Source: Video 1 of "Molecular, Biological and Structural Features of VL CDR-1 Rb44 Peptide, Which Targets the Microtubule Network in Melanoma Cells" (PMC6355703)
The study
The authors test short synthetic peptides copied from the light-chain CDR1 regions of antibodies on tumour cells, using cell assays, mouse tumours and computer modelling of peptide and tubulin.

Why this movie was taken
To follow tubulin in living cells during exposure to peptide. Cultured mouse melanoma cells (B16F10-Nex2) were transduced with a baculovirus (CellLight BacMam) to express fluorescent tubulin, shown in green. The methods call it GFP-tubulin; the supplementary caption says Tubulin-RFP. Three panels, labelled: left, Control (vehicle); middle, Rb29L1; right, Rb44L1; both peptides at 260 µM. Each panel is a different field of cells. Images were taken every 10 min for 2 h on a time-lapse fluorescence microscope at 37°C and 5% CO2, magnification ×400; the printed clock runs from 00h00min to 02h00min. The file has many more frames than a 10-min interval would give and was assembled in video software, so some frames may be repeats or blends. No scale bar is seen in the first and last frames.

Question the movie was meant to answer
Does either peptide change the tubulin fluorescence or the appearance of the cells over 2 h compared with vehicle, and if so, when and how?

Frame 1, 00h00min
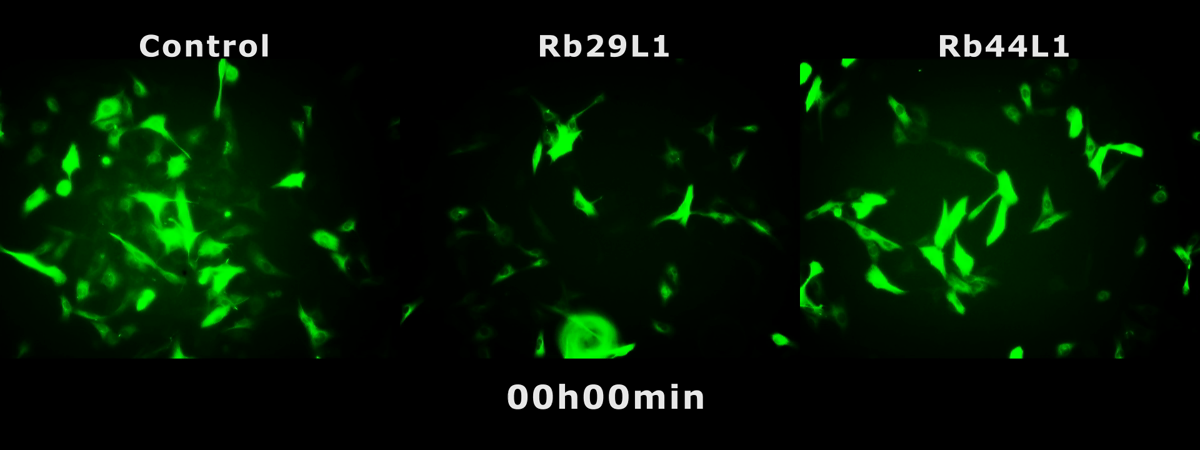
These mouse melanoma cells keep their shape, internal transport and division machinery running on microtubules, hollow polymers of α/β-tubulin that constantly exchange subunits with a soluble pool. The movie asks whether two antibody-derived peptides, Rb29L1 and Rb44L1, disturb that system within two hours. A drug that blocks assembly or over-stabilises polymer would typically change microtubule organisation, and often cell shape.

At time zero, cells in all three fields are mostly spread and spindle-shaped or polygonal, many with tapering processes, as expected of adherent melanoma cells with a working cytoskeleton. In the Rb44L1 close-up, dimmer cells show tagged tubulin filling the cytoplasm and excluded from an oval nucleus, some with faint streaks along the cell's long axis. Single microtubules are not resolved, so the signal combines polymer and free tubulin.

Brightness varies greatly between neighbours, probably because each cell took up a different dose of baculovirus; the brightest are saturated, which could hide modest losses. The control field holds more labelled cells than the Rb29L1 field, where a large, blurred round body probably is a rounded cell or clump above focus. Each field is therefore best compared with its own start. No peptide effect can be judged yet.

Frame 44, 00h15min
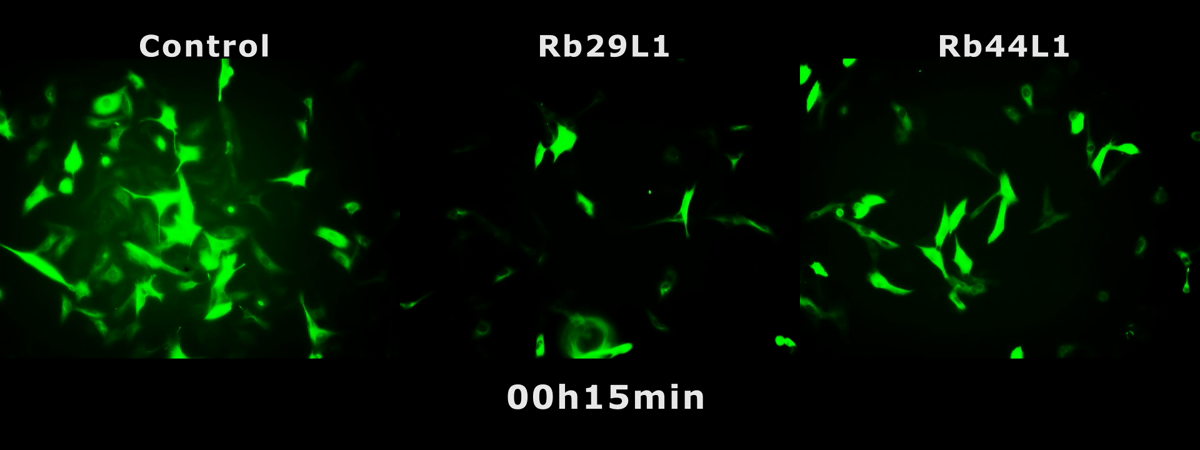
Control melanoma cells are reshaping and probably dividing, while both peptide-treated fields are losing tagged-tubulin signal, first from their dimmer cells. In the control, an oval cell near the bottom pinches into two lobes at about 6 min, which then spread into a joined, star-shaped pair, as daughter cells do when they re-adhere. Higher up, a spread cell withdraws a long, tapering process, then sends one toward the neighbour below. Actomyosin probably drives these movements while microtubules extend and support the processes.

Under Rb29L1, faint cells, thin processes, the blurred body and the background haze dim together, mostly by 7 min, which suggests a loss of haze or focus as much as a change inside cells. Yet at the lower right a labelled cell rounds up and pinches into two abutting lobes by 12 min, so division is probably still possible there.

Under Rb44L1, dim spread cells fade progressively, one triangular cell falling to about a third of its starting signal, and a cell at the left edge becomes compact. Most bright cells stay saturated and elongated, which hides losses. The control shows no such field-wide fall, but fading alone does not establish microtubule depolymerization.

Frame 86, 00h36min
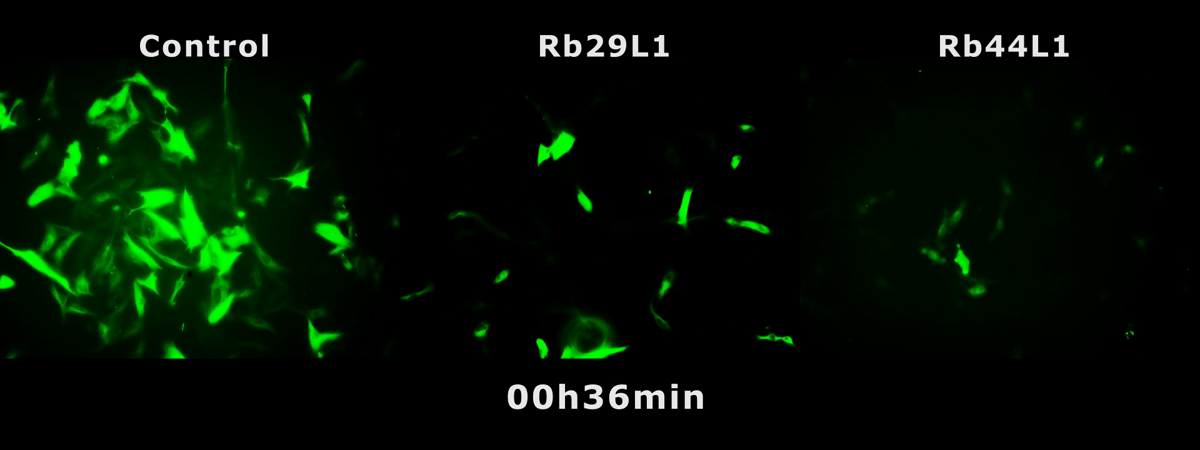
Rb44L1-treated cells are now losing tagged tubulin abruptly. A burst of outer cells empties between about 18 and 25 min; the four bright spindle-shaped cells of the central cluster hold until 28 min, then three collapse in turn at about 28, 32 and 35 min, each dropping between consecutive images while a neighbour stays bright. They leave narrow, beaded remnants, and the last bright cell now bears rounded knobs, which look like membrane blebs. Bleaching or focus drift would not pick cells one by one. Depolymerization alone should redistribute tubulin rather than remove it, so the membrane has probably ruptured or become leaky; a membrane-integrity dye would test this.

Control cells meanwhile divide. A large cell near the upper left loses its dark nuclear area as it rounds up by about 23 min, becomes a block, and splits into two joined daughters by 28-30 min. Two dimmer cells round, pinch and re-spread similarly, one keeping a bright dot, probably a midbody, between its halves.

Under Rb29L1, cells keep their signal but retract: a cell with side processes becomes a rod, and a tapered neighbour shortens and brightens, probably as its cytoplasm thickens. At the lower right, the two lobes spread apart but stay joined by a strand.

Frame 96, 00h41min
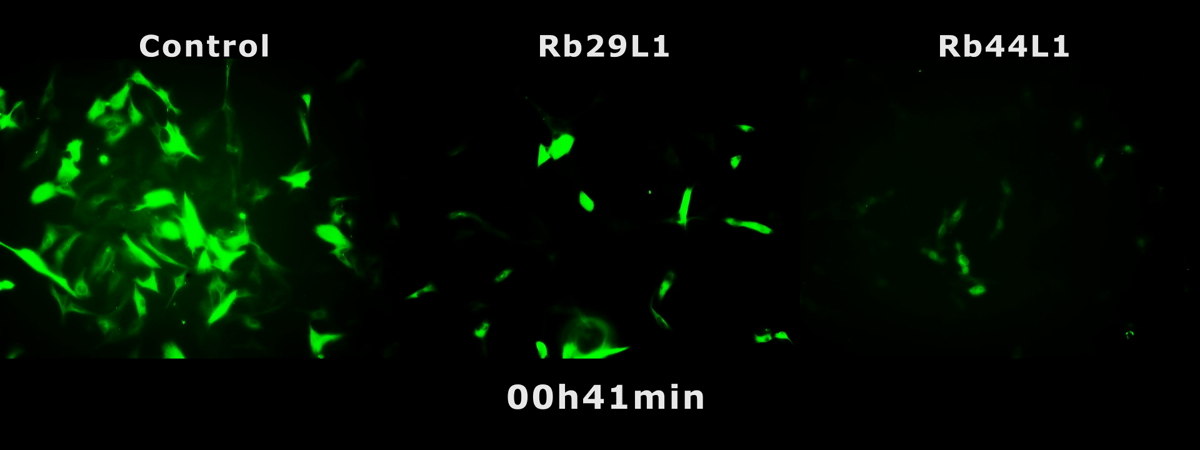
The last bright spindle-shaped cell of the Rb44L1 cluster has now lost much of its tagged tubulin. It is still bright at 38 min and is a narrower, knobbed body in the next distinct image, at about 39 min, so the drop happens within one imaging interval and its true speed is hidden. Remnants that dimmed earlier change little, which fits sudden, cell-by-cell leakage better than gradual bleaching. Some tubulin stays behind, perhaps as polymer or trapped protein. A compact cell just below remains bright.

Under Rb29L1, cells still retain tubulin while contracting: a spindle-shaped cell becomes a compact oval. The strand joining the two bodies near the lower right disappears; as these arose when one rounded cell pinched in two, this is probably daughters parting.

Control cells also round up abruptly. One central wedge-shaped cell becomes a bright ball by 37 min, leaving faint strands, probably retraction fibres, behind it. Entry into mitosis is likely, since other cells in this field have rounded and then split, though no chromosome marker confirms it. Rounding alone is therefore not a peptide effect, whereas rapid signal loss remains specific to Rb44L1 here.

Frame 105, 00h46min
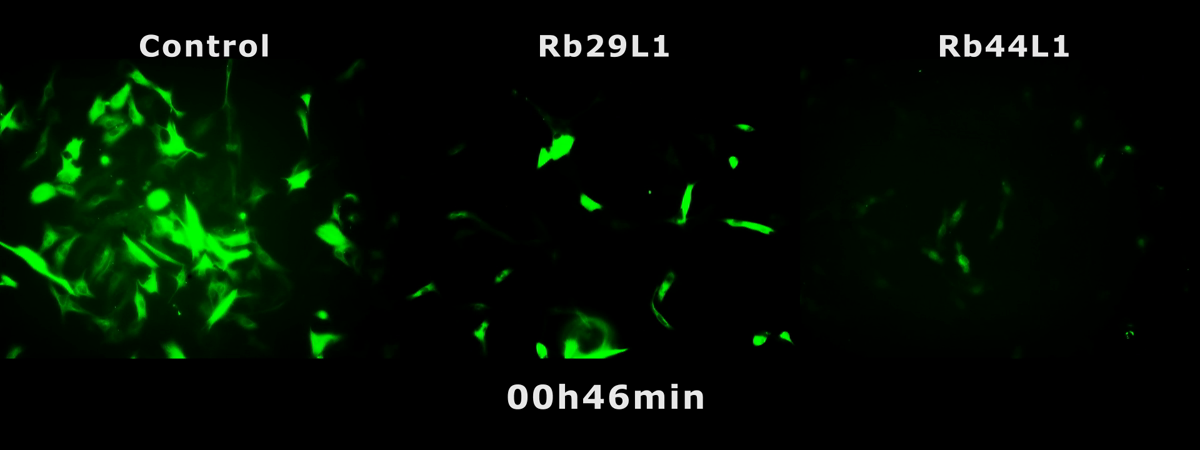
A control melanoma cell is probably completing mitosis while its neighbour enters it. The central cell that had rounded by 37 min elongates at about 42 min and by 44 min consists of two parts, as expected when anaphase and cleavage follow rounding. Just above it, an elongated cell withdraws its tapering end and becomes a bright ball by 42 min, leaving small fragments or adhesion remnants, and stays round through 46 min. Neither cell loses tagged tubulin.

Under Rb29L1, cells keep their tubulin while some continue to compact: a small spindle-shaped cell becomes rounder, and the two bodies near the lower right, no longer joined by a strand, become more compact and separate, as daughters might.

Under Rb44L1, a compact cell just below the central cluster is among the last to empty. It had grown rounder and brighter while its neighbours collapsed, then at 42 min drops to a faint patch in a single image step. Its late loss shows that neighbouring cells fail at very different times. The other remnants change little, consistent with retained polymer or trapped protein after leakage.

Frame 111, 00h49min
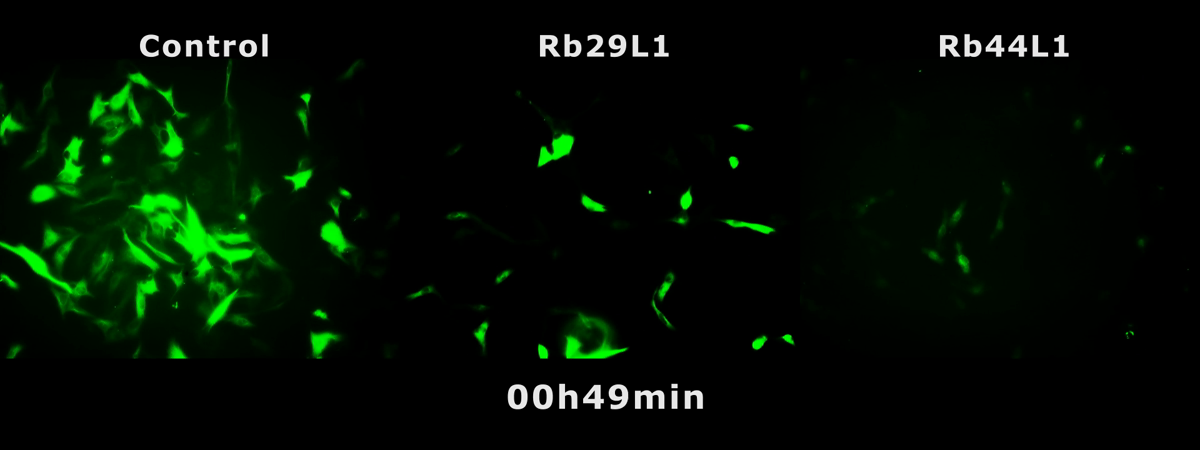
The control cell that had rounded by 42 min leaves its round state and begins to cleave. Soon after 46 min it flattens into a broad dome, and by 49 min it has two lobes, a sequence expected of a cell leaving mitosis. Just below it, the two parts of the earlier ball have opened a dark gap spanned by a fine bridge with a bright bead, probably the midbody left where spindle microtubules were bundled. Above them, a spread cell with a dark nuclear area withdraws its long tapering process and rounds that end.

Under Rb29L1, the rod-shaped cell retracts abruptly into a compact oval, leaving a small fragment at its former lower end, probably adhesion residue, yet stays bright; contraction and mitotic rounding both fit. The elongated cell beside it lengthens slightly, so contraction is not uniform.

Rb44L1 remnants hardly change, suggesting that the remaining tubulin is retained.

The shape changes arrive as jumps between held images, so the printed minutes do not show how fast a cell rounds or cleaves.

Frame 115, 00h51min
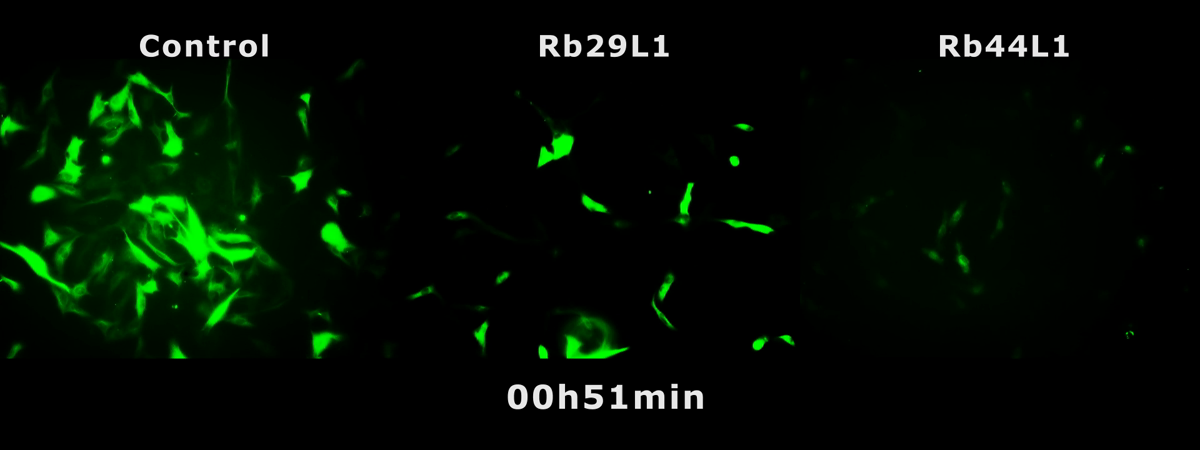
A control melanoma cell has now nearly cut itself in two. The two lobes of the central cell that had been a ball become separate angular bodies joined only at a narrow point, so its rounding was probably mitosis and this its cytokinesis. The pair below it keeps its bright bead between spreading daughters.

Under Rb29L1, the cell that had retracted into a compact oval becomes a rod again by 51 min, reaching back to the fragment left at its former lower end. It may be re-extending along residual adhesions, with actin driving the extension, or elongating as a dividing cell does in anaphase; either way its shape machinery is working. At the lower right, one compact body lengthens into an arc toward its neighbour, while a small cell near the upper right becomes rounder. Contraction under Rb29L1 is therefore at least partly reversible, as in the control.

Rb44L1 remnants show no comparable recovery of shape or tubulin signal, consistent with lasting damage.

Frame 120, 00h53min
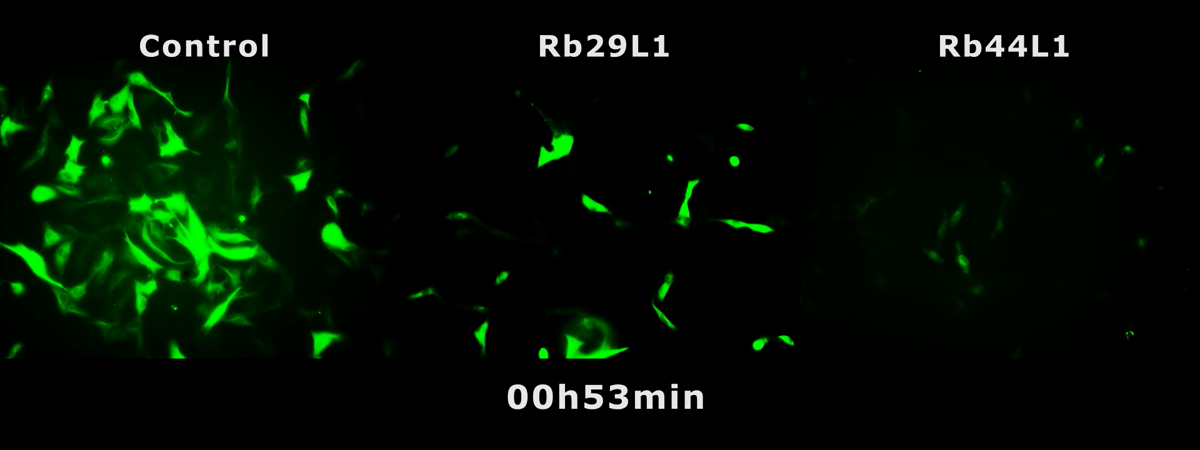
Both the control and the Rb29L1 field contain cells that appear to be entering or leaving mitosis. In the control, the two daughters in the central cluster draw apart on a narrow bridge. Near the upper left, a dim, spindle-shaped cell shows two bright spots flanking its dark nucleus, probably microtubule asters forming around separated centrosomes. Higher in the field, a club-shaped cell becomes triangular and sends a fine new process sideways, with actin likely driving the protrusion and microtubules following into it, and an elongated cell at the lower left edge becomes compact.

Under Rb29L1, the rod-shaped cell lengthens and tapers, extending its upper end while its lower end stays in place, and begins to narrow in the middle. Just above it, a very faint, spread cell rounds up where it lay and becomes a small, bright body. Mitotic rounding is likely, since concentrating the same cytoplasm would brighten it sharply, though contraction could look the same.

Rb44L1 remnants keep their places, with no sign of recovery.

The changes again arrive in one step, so their true speed is unknown.

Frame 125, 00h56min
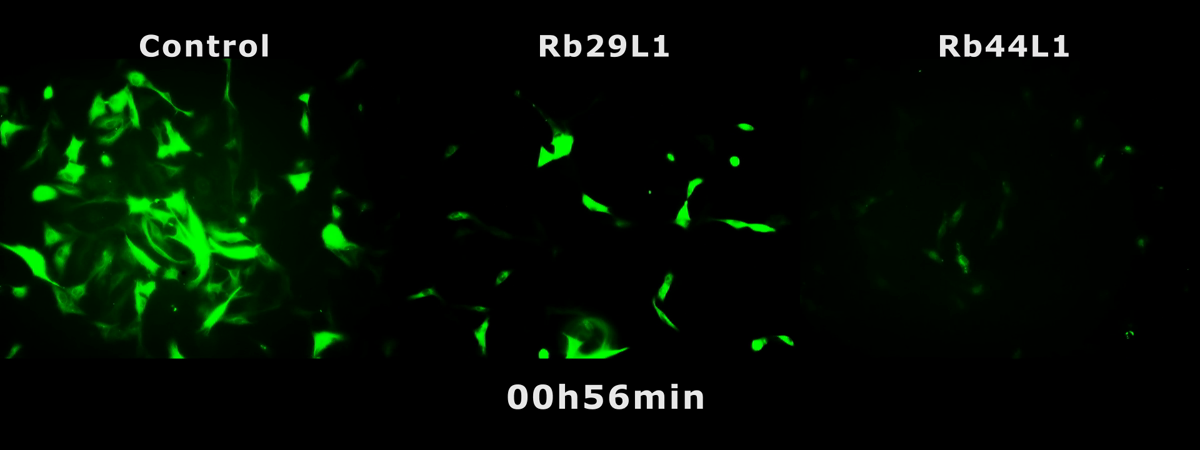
A control melanoma cell near the upper left is probably rounding for mitosis. The dim, spindle-shaped cell that had shown two bright spots beside its nucleus becomes a small, bright oval with no dark nuclear area, as expected once the nuclear envelope breaks down and tubulin fills the rounded cell. Its signal probably rises because the same cytoplasm is thicker and more concentrated, rather than from new expression. The triangular cell broadens toward the side where it had sent its fine process, and most of that process disappears, probably withdrawn or absorbed as a broader, actin-driven edge advanced. In the central cluster, the two daughters separate slightly further but keep a thin bridge, as in late cytokinesis.

Under Rb29L1, the rod-shaped cell narrows to a thin waist between two bright ends. After its rounding and elongation, this looks like a cleavage furrow, although an uneven stretch could look similar. The small round body above it stays compact. A small cell at the lower left dims without shrinking, consistent with flattening.

Rb44L1 remnants change little, without recovery. Again, the changes come in a single step.

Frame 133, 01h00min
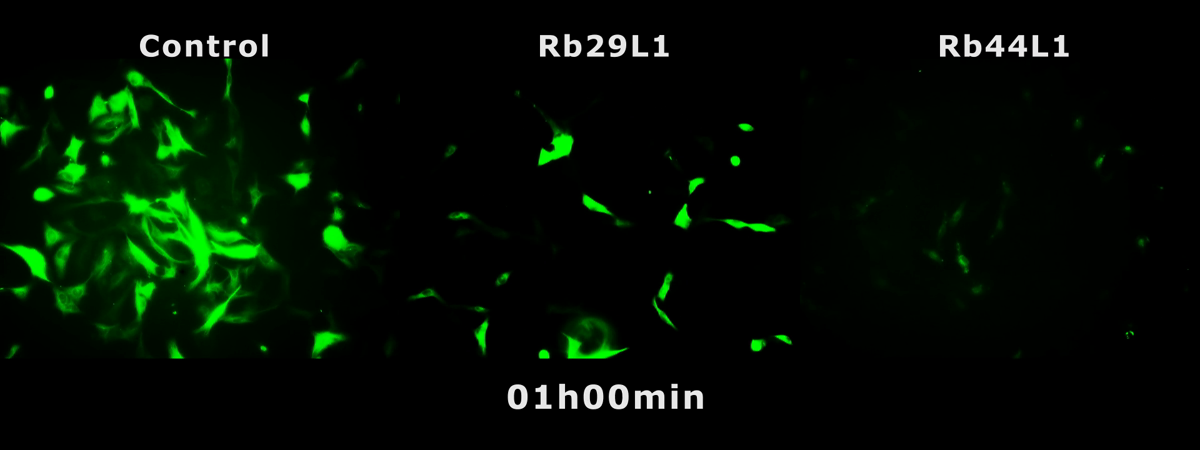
Rb29L1-treated cells are probably dividing, which means their microtubules can still support a working spindle. The rod-shaped cell with a thin waist is now two bright bodies with a dark gap between them, completing a sequence of rounding, elongation, pinching and separation. The small round body above it also changes into two faint, spreading halves with a bright dot between them, probably a midbody, so its dimming fits daughters flattening and thinning rather than loss of contents.

Control cells continue to remodel. The triangular cell narrows into a branched form and sends a tapering process outward, while a faint angular cell becomes visible below it. In the central cluster, the two daughters become more angular and move apart on a thin, arched bridge bearing a small bright bead near one of them; after the rounding and cleavage that came before, this is very probably a midbody, though a retraction fibre could look similar.

Rb44L1 remnants remain in place, at most slightly fainter, with no recovery.

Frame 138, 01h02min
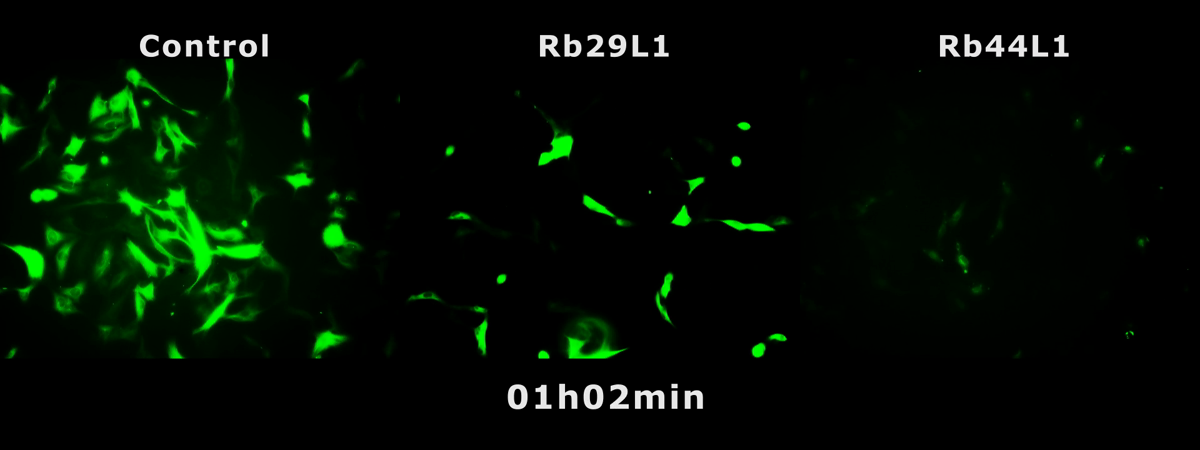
Control melanoma cells are dividing at several places. An oval, bright cell at the left of the field becomes two abutting lobes with a narrow waist, as expected when an actomyosin ring pinches a cell in two. Near the upper left, the cell that had rounded into a bright oval is now two elongated halves with a small, bright dot between them, probably the midbody, so its rounding was very probably mitosis. A very faint cell beneath the top cluster contracts into a small bright body. A cell at the left edge withdraws its tapering tail and broadens. In the central cluster, the bead on the bridge persists.

Under Rb29L1, two dim, small cells become compact and bright. The one toward the left edge had shown a bright cap at each end of its nucleus just before, as duplicated, separated centrosomes would, so mitotic rounding is likely; simple contraction could also explain the brightening. Another cell extends a pointed process, and the two bodies from the rod stay apart, so Rb29L1-treated cells still round, cleave and spread, much as in the control.

Rb44L1 remnants show no recovery.

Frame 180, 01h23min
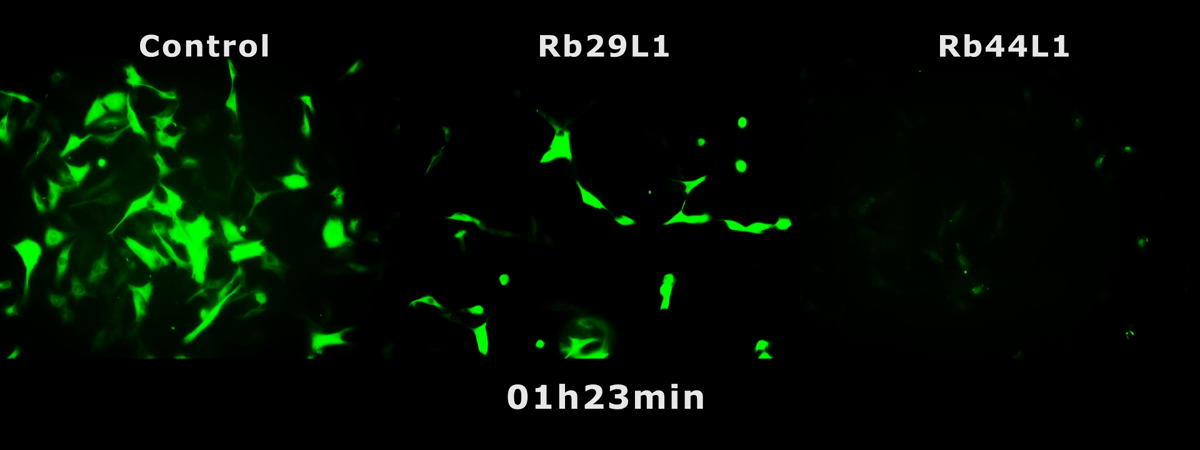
Cells complete division in both the control and the Rb29L1 field. In the control, the two lobes at the left flatten by 01h09min into a curved pair with a small bright dot between them, probably a midbody, and by 01h23min are dimmer, spread cells side by side. The small body beneath the top cluster also splits. A star-shaped cell drives out a long process from about 01h13min, and the cell at the left edge regrows a tail.

Under Rb29L1, the dim cell toward the left edge, rounded at 01h02min, pinches at 01h07-01h09min and by 01h12min is two spreading daughters with a bright dot between them. The two bodies from the rod stay separate, joined by a beaded thread while the lower one flattens sideways, so a bipolar spindle and cytokinesis are probably still possible with this peptide. Another small cell at the lower left rounds, becomes two-lobed at about 01h12min, then returns to one rounded body, perhaps a failed cleavage or blebbing. Two bodies farther to the right merge in outline.

Most Rb44L1 remnants fade to about half, by slow loss of retained tubulin or bleaching, while a few compact puncta brighten slightly, perhaps through aggregation or a small focus change.

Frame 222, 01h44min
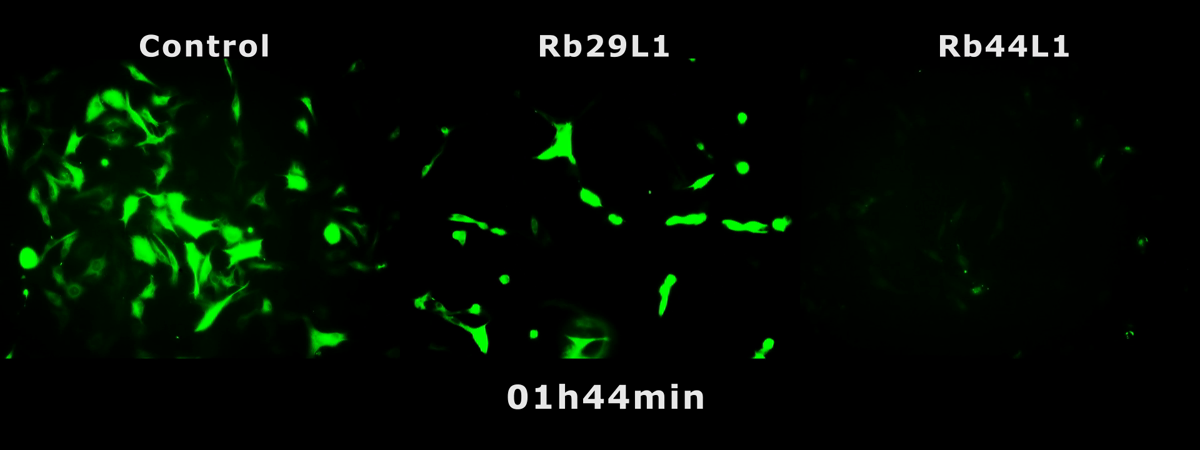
Control melanoma cells are still completing division. Beside the bright, tailed cell at the left of the field, a dim, spread cell becomes compact and bright by 01h28min, pinches at 01h30-01h34min, and by 01h37min is two daughters pulling apart with a small bright dot, probably a midbody, between them. A spindle-shaped neighbour then narrows into two lobes and separates, leaving a similar dot. Mitosis takes about 52 min in HeLa cells (PMC3180452), so the printed clock probably understates real time: a new control image appears about every 2.3 printed minutes, which at the stated 10-min interval would make the movie several times longer than it reads. By 01h44min the tailed cell has rounded up, leaving fragments of its tail.

Under Rb29L1, no clear division appears here. A connected pair of cells rounds by 01h37min, then partly re-elongates, and a cell with side processes contracts into a rod. Several small cells, including the one that failed to stay split, remain round and bright throughout, longer than the control cells that divided. This could be mitotic delay, as spindle poisons cause, or poor adhesion.

Rb44L1 remnants barely change, without recovery.

